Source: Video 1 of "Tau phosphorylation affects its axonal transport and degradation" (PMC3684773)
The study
The authors express wild type human tau, or mutants that mimic permanently phosphorylated or non-phosphorylatable tau, in cultured cells and rat neurons, and test how phosphorylation bears on tau's microtubule binding, axonal transport and degradation.

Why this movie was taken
It is the wild type example for live imaging of tau in axons; companion movies show the phosphomimic mutants. Rat embryonic cortical neurons, 5 days in vitro, were transfected with the longest human tau isoform (2N4R) fused to EGFP and filmed about 48 h later at 37 °C. One greyscale panel shows EGFP-tau fluorescence (brighter means more tau) in a stretch of axon; the paper describes tau in axons as having a punctate morphology. Widefield epifluorescence, 100× oil objective. Frames were taken every 1–2 s for 2–4 min; the exact interval of this file is not given and no clock is printed. There are 100 frames. Scale bar 5 µm. The direction of the cell body is not stated.

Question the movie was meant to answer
Do fluorescent wild type tau particles change position along the axon during the recording, and if so, how many, how far and with what pauses?

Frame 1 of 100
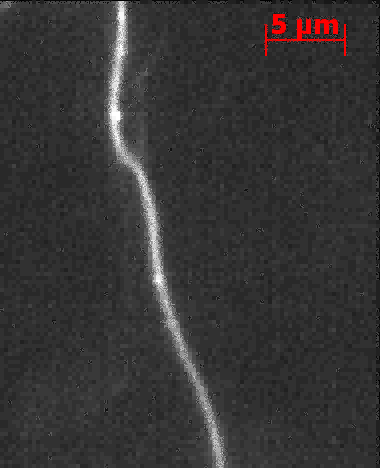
The axon has distributed EGFP-tau along its whole visible length, about 30 µm, with two clear puncta about 11 µm apart: a strong one just before the sharp bend and a weaker one beyond it. Two fainter local excesses are just discernible, one about 4 µm from the strong punctum on the side away from the bend, the other about 3 µm beyond the weaker one. Tau binds along axonal microtubules through its repeat domain, and in other work each molecule stays bound for only tens of milliseconds before hopping on (PMC9205779). The continuous signal is therefore probably microtubule-bound tau mixed with a soluble pool, which a widefield image cannot separate.

The puncta are local excesses of tau over that pool. They could be tau assemblies, tau associated with moving cargo, denser microtubule stretches or slight swellings of the axon, since a thicker segment also looks brighter.

Axons make little of their own tau, so most must arrive from the cell body. Slow transport of this kind is thought to consist of fast, motor-driven runs along microtubules, kinesin outward and dynein back, broken by long pauses. Phosphorylation can loosen tau from microtubules, and this wild type protein, which the neuron's own kinases and phosphatases can still modify, is the reference for the mutants.

One frame cannot show whether any punctum is travelling or parked, and with the cell body's direction unknown, outward and return movement cannot be told apart.

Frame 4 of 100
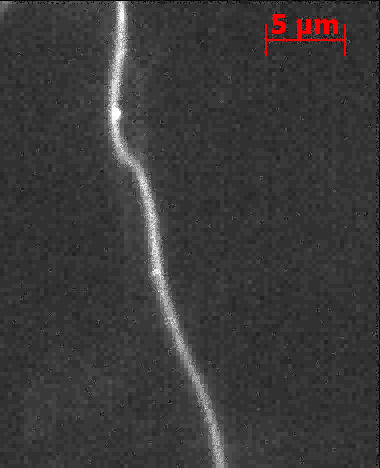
The weaker tau punctum is creeping along the axon toward the bend. It shifts the same way in each successive frame and ends about 0.5 µm from where it began, while the bend and the axon's outline stay put, so the specimen has not drifted. The strong punctum moves by little more than 0.1 µm, below one camera pixel, and is best called parked for now.

At 1–2 s per frame, the weaker punctum averages roughly 0.1–0.2 µm/s, slower than the 1 µm/s or so typical of uninterrupted fast motor runs. It may be tau on cargo drawn along microtubules by a motor that stalls or is opposed, but a step this short could also be constrained diffusion of a tau assembly. The displacement argues against a fixed swelling or a stable dense microtubule stretch, though not against a small bulge travelling with cargo.

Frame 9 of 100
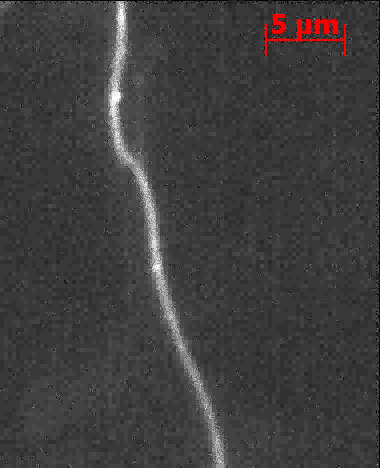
The strong tau punctum has left its pause, made a short run and stopped again, the stop-and-go pattern expected of slow axonal transport. It moves away from the bend by about 0.2, 0.5 and 0.3 µm in three successive steps, then holds still from frame 7 to frame 9, about 1 µm from its start. Its fastest step corresponds to roughly 0.25–0.5 µm/s.

The weaker punctum creeps only about 0.3 µm in the same direction. Because the two move by different amounts while the bend stays fixed, drift or stretching of the axon cannot explain both.

The strong punctum stays compact and bright, so a body of tau is relocating, which argues against a fixed swelling here too. A motor probably pulls it, either as tau on cargo or as a short microtubule coated with tau, and the halt could be motor detachment or an obstacle. One run this short does not exclude diffusion.

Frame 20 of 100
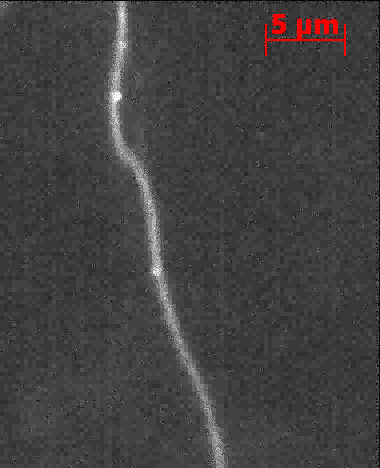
The weaker tau punctum has reversed direction, while the strong one stays parked. The weaker punctum continues about 0.7 µm toward the bend by frame 13, then turns back and covers about 1 µm away from it by frame 20, ending some 0.25 µm behind where it started. Its return is even, about 0.16 µm per frame, or roughly 0.1-0.15 µm/s.

Axonal microtubules are known to point nearly all plus-end outward, so a motor-driven reversal would probably mean a switch between kinesin and dynein on the same tau-bearing cargo. The evenness of the return favours a pull, but so short a back-and-forth also fits loosely tethered movement and does not support steady one-way transport. The faint punctum about 3 µm beyond it shifts by only 0.1-0.2 µm, less than a camera pixel, yet in the same direction each time, a first hint that the two may be mechanically linked.

The strong punctum stays within about 0.1 µm, extending its pause since frame 7 to about 13-26 s. On its far side from the bend, the other faint punctum has begun to creep away from it, by about 0.3 µm. Tau along the shaft looks slightly dimmer, but bleaching or focus could account for that without tau being lost.

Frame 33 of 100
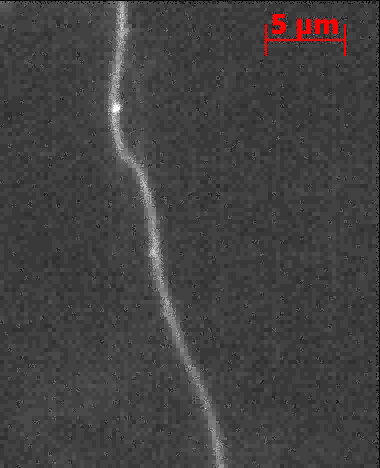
The two clear tau puncta are now moving toward each other, so tau is carried both ways in the same stretch of axon at once. The strong punctum ends its pause at about frame 27, after roughly 20-40 s. It then moves toward the bend by about 0.2, 0.5 and 0.1 µm over successive pairs of frames, undoing a little over half of its earlier run. The weaker one holds until about frame 22, then reverses again and covers some 1.1-1.2 µm toward the bend, mostly after frame 27, at about 0.1-0.2 µm/s.

A faint third punctum, beyond the strong one on the side away from the bend, meanwhile creeps about 0.8 µm farther away without a visible reversal, at about 0.03-0.06 µm/s. It starts while the strong one is still parked and continues as that one moves the opposite way, so the axon's contents are not simply sliding as one body.

With microtubules aligned, opposite travel would probably need kinesin on one particle and dynein on the other, and each clear punctum's own reversal suggests that both motors can engage it. The weaker punctum's sustained one-way creep favours motor pulling over random jitter, but the strong one's partial return still fits a tethered assembly. The shaft keeps fading while both clear puncta hold most of their excess brightness, so there is no sign that they are losing tau.

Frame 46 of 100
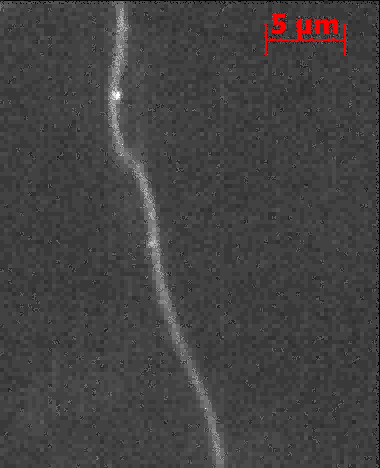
The strong tau punctum has reversed a second time and returned to within about 0.1 µm of its earlier parking place. It moves away from the bend by about 0.1, 0.5 and 0.15 µm over successive pairs of frames, most of it in one step equivalent to about 0.2-0.45 µm/s, then stays still from frame 39 to 46 (7-14 s). It has now shuttled both ways over the same 0.8 µm. Repeated halts at one spot hint at a local obstacle, a microtubule end or a tether there. Kinesin and dynein alternating on one cargo could produce this shuttling, but so could a confined tau assembly, so long-distance transport is not yet shown.

The weaker punctum nearly pauses, creeping only about 0.3 µm toward the bend by frame 44, then another 0.3 µm by frame 46. It and the strong punctum share a direction along the axon but not their timing, so those two are probably moved and stopped independently. The faint punctum beyond the weaker one behaves differently: it advances about 0.5 µm around frames 32-35 and 0.4 µm around frames 45-46, in step with the weaker one's advances. Two particles about 3.5 µm apart moving together suggests a shared carrier, perhaps one sliding microtubule or bundle, although its faintness makes this tentative.

The faint punctum on the other side of the strong one slows, gaining about 0.25 µm.

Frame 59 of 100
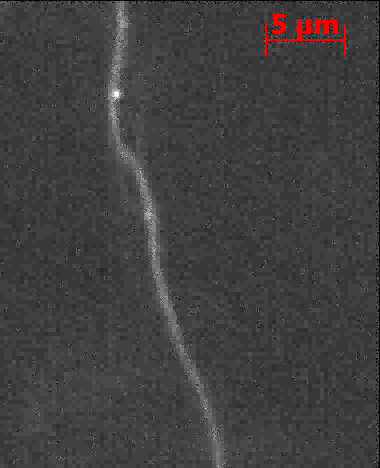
The weaker tau punctum now advances in runs and pauses that keep one direction, the clearest sign yet of directed transport in this axon. It moves about 0.6 µm toward the bend by frame 48, nearly halts until frame 55 (7-14 s, creeping 0.1-0.2 µm), edges forward, then covers about 0.75 µm between frames 57 and 59. That last run, roughly 0.2-0.4 µm/s, matches its fastest earlier steps, around frames 46-47.

Since frame 20 it has gained about 3.5 µm without a visible reversal, which weakens the idea of loosely tethered diffusion for this particle. One motor type probably now dominates, with detachment, obstacles or opposing motors causing the pauses. Which motor remains unknown without the cell body's direction. The faint punctum beyond it, which had moved in step with it, stays within about 0.2 µm after frame 48 and is left behind by the new run. Any link between them has therefore probably given way, or the weaker punctum now travels on its own motor.

The strong punctum stays within about 0.1 µm, extending its pause since frame 39 to 20-40 s. On its other side, the remaining faint punctum creeps a further 0.3 µm away from the bend and begins to merge with a fixed tau-rich stretch. The strong one's immobility between two moving particles shows that the halt is particular to that particle or site, consistent with a local tether or obstacle.

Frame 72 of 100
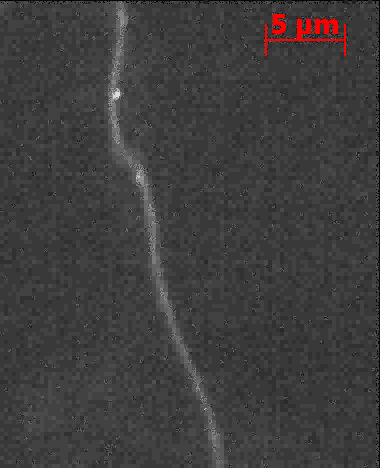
The weaker tau punctum keeps travelling one way and covers about 2.4 µm toward the bend, strengthening the case for directed, motor-driven transport. It eases off from about 0.5 to 0.2-0.3 µm per two frames by frame 65, then covers about 1.4 µm by frame 70, at roughly 0.15-0.3 µm/s. It advances only about 0.1 µm by frame 72, where the axon starts to bend.

Since frame 20 it has gained nearly 6 µm, averaging about 0.06-0.12 µm/s with pauses, without a visible reversal. A diffusing assembly would be expected to backtrack over that time, so one motor type probably prevails. The latest halt could reflect microtubules curving or ending at the bend, but it has also paused on straighter stretches. The punctum stays compact and at least as bright as before, so its tau seems to travel together rather than exchange away.

The strong punctum remains parked, now for about 33-66 s since frame 39, its longest pause yet, consistent with a local tether or disengaged motors.

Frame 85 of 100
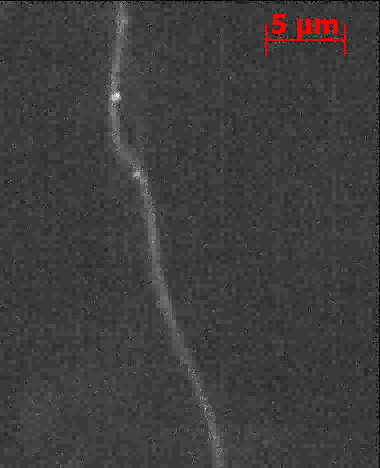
Both tau puncta are now essentially parked, the pause phase that keeps slow axonal transport slow even when individual runs are faster. The weaker punctum gains only about 0.2 µm between frames 72 and 85, less than one camera pixel, so its long one-way advance has stalled for about 13-26 s where the axon starts to bend. This is its longest near-halt yet, which makes a local obstacle such as curving, crossing or ending microtubules more plausible, though detached or opposed motors would look the same. In purified systems, tau on the microtubule can itself make kinesin detach, so tau-rich stretches could also contribute.

The strong punctum remains parked, now for about 46-92 s since frame 39. Its shift of little more than 0.1 µm toward the bend after frame 81 is too small to call a run. Both puncta stay compact, so stopping does not visibly disperse their tau. The pauses overlap but began separately, giving little reason to infer a shared cause.

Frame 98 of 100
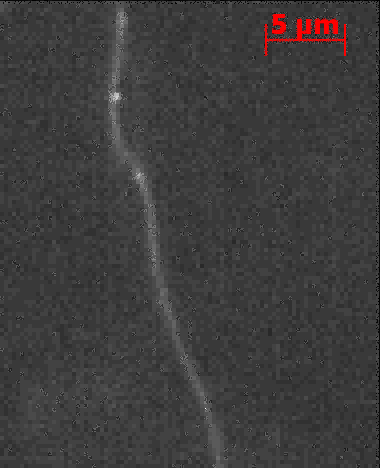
Both clear tau puncta remain paused to the end of the interval: about 26-52 s for the weaker one since frame 72, and 59-118 s for the strong one since frame 39. The weaker punctum slips back only 0.1-0.2 µm from the bend after frame 91, which is less than a camera pixel and undoes about half of its earlier small gain. That looks more like loose play around a tether or stalled motors than a motor-driven reversal. Both puncta stay compact, so their tau is not visibly dispersing.

Over the recording, one wild type tau particle has travelled about 6.6 µm net in short runs at a few tenths of a µm/s, while the strong one shuttled within about 1.3 µm and ended near its frame 9 parking place. The two fainter particles also moved before stopping: one crept about 1.9 µm at no more than about 0.1 µm/s, the other about 1.6 µm, partly in step with the weaker clear punctum. All four ended displaced the same way along the axon, but the weaker clear one gives much the best evidence of directed transport. Four particles, with the cell body's direction unknown, cannot show which motor dominates or how phosphorylation would alter the runs.

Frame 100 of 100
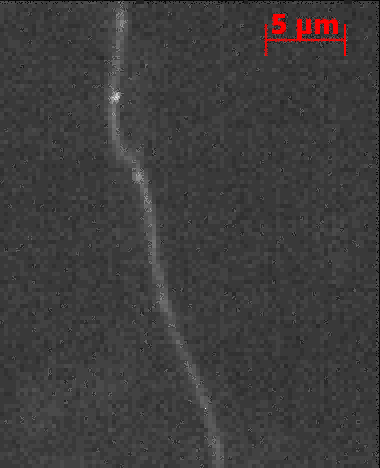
Both clear tau puncta stay paused as the recording ends, with no shift above a small fraction of a micrometre in these last 2-4 s. The weaker one has now been stalled near the bend for about 28-56 s and the strong one parked for about 61-122 s. Neither loses brightness beyond frame-to-frame noise, so nothing suggests that its tau is dispersing.

The particles finish about 5.4 µm apart, compared with 11 µm at the start, because the weaker one advanced while the strong one moved only slightly the same way. Since both are still paused, these durations are minimum values, and the film cannot tell whether the motors have detached, are held in opposition or are blocked. Pauses this long beside runs of a few tenths of a µm/s fit the stop-and-go model of slow transport, although only one of the four visible particles gives strong evidence of directed movement.

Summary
Tau in this axon forms a continuous pool, probably a mix of microtubule-bound and soluble protein, that carries two clear compact puncta and two fainter ones. Such puncta could be tau assemblies, tau on cargo or tau-coated short microtubules. In the stop-and-go model of slow transport, kinesin and dynein move such particles in short runs between long pauses.

At 1–2 s per frame, the film lasts about 99–198 s. The strong punctum moves about 1.2 µm away from the bend by frame 7 (6–12 s) and pauses. It goes a little over half of the way back between about frames 27 and 33 (26–64 s), returns by frame 39 (38–76 s) and stays parked. The weaker one moves back and forth until about frame 20 (19–38 s), then advances about 6 µm toward the bend in runs and pauses. It stalls there from about frame 72 (71–142 s). Both remain paused at the end. Of the faint ones, the punctum beyond the strong one creeps away from the bend until about frame 62; the one behind the weaker punctum follows some of its movements until about frame 48. The weaker particle's persistence favours motor-driven transport; the strong one's shuttling also fits confined diffusion.

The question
Yes, wild type tau particles change position: two clear particles and two faint ones do so. The weaker clear one travels about 6.6 µm net (frames 1, 20, 46 and 100), with runs of about 0.1–0.4 µm/s, an early back-and-forth, near-pauses of roughly 9–22 s (frames 34–45) and 7–14 s (frames 48–55), and a final stall of at least 28–56 s. The strong one shifts about 1.2 µm net, mostly before frame 9, reverses twice, and pauses for about 20–40 s and then at least 61–122 s. The faint particles shift about 1.9 and 1.6 µm net, mostly below 0.1 µm/s. All four end displaced the same way along the axon. The bend shifts by no more than about 0.1 µm, which excludes drift.

The movie answers clearly that particles move and how far, but only partly gives pauses and speeds, because the interval is uncertain and final pauses are cut off. Transport direction relative to the cell body remains unknown.

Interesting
1. The strong punctum parks twice at nearly the same site (frames 20 and 46–100). A microtubule end, an organelle or a tether may hold it there. The return is clear; the cause is a guess. Co-imaging EB3 and mitochondria, and checking whether other particles stop there, would test it.

2. The weaker clear punctum and the faint one about 3 µm behind it move in step, including a reversal, until about frame 48; then the first leaves alone (frames 13, 20, 35, 46 and 59). A shared sliding microtubule or bundle could link them. Confidence is moderate for the shared timing and low for the cause. Co-imaging sparsely labelled tubulin would show whether a microtubule moves with them.

3. The shaft loses about 70% of its signal, while the two clear puncta lose roughly a third or less of their excess over it (frames 1, 46 and 100). In other neurons, axonal wild type tau recovers from bleaching within seconds (PMC13619133), so puncta in free exchange should have faded with the shaft. Slow exchange alone is not enough, because bleaching should dim both by the same fraction; tau gain, bleach-resistant dense tau or a nonlinear display are needed. Confidence is low to moderate, since the strong punctum is near saturation early. Bleaching or photoactivating a single punctum, with raw intensity measurements, would measure exchange.

4. The weaker punctum stalls where the axon bends (frames 72–100). Curved, crossing or ending microtubules might impede motors, but it also paused on straighter stretches, so confidence is low. Tracking many particles in axons guided along straight and curved micropatterns would show whether pauses cluster at bends.

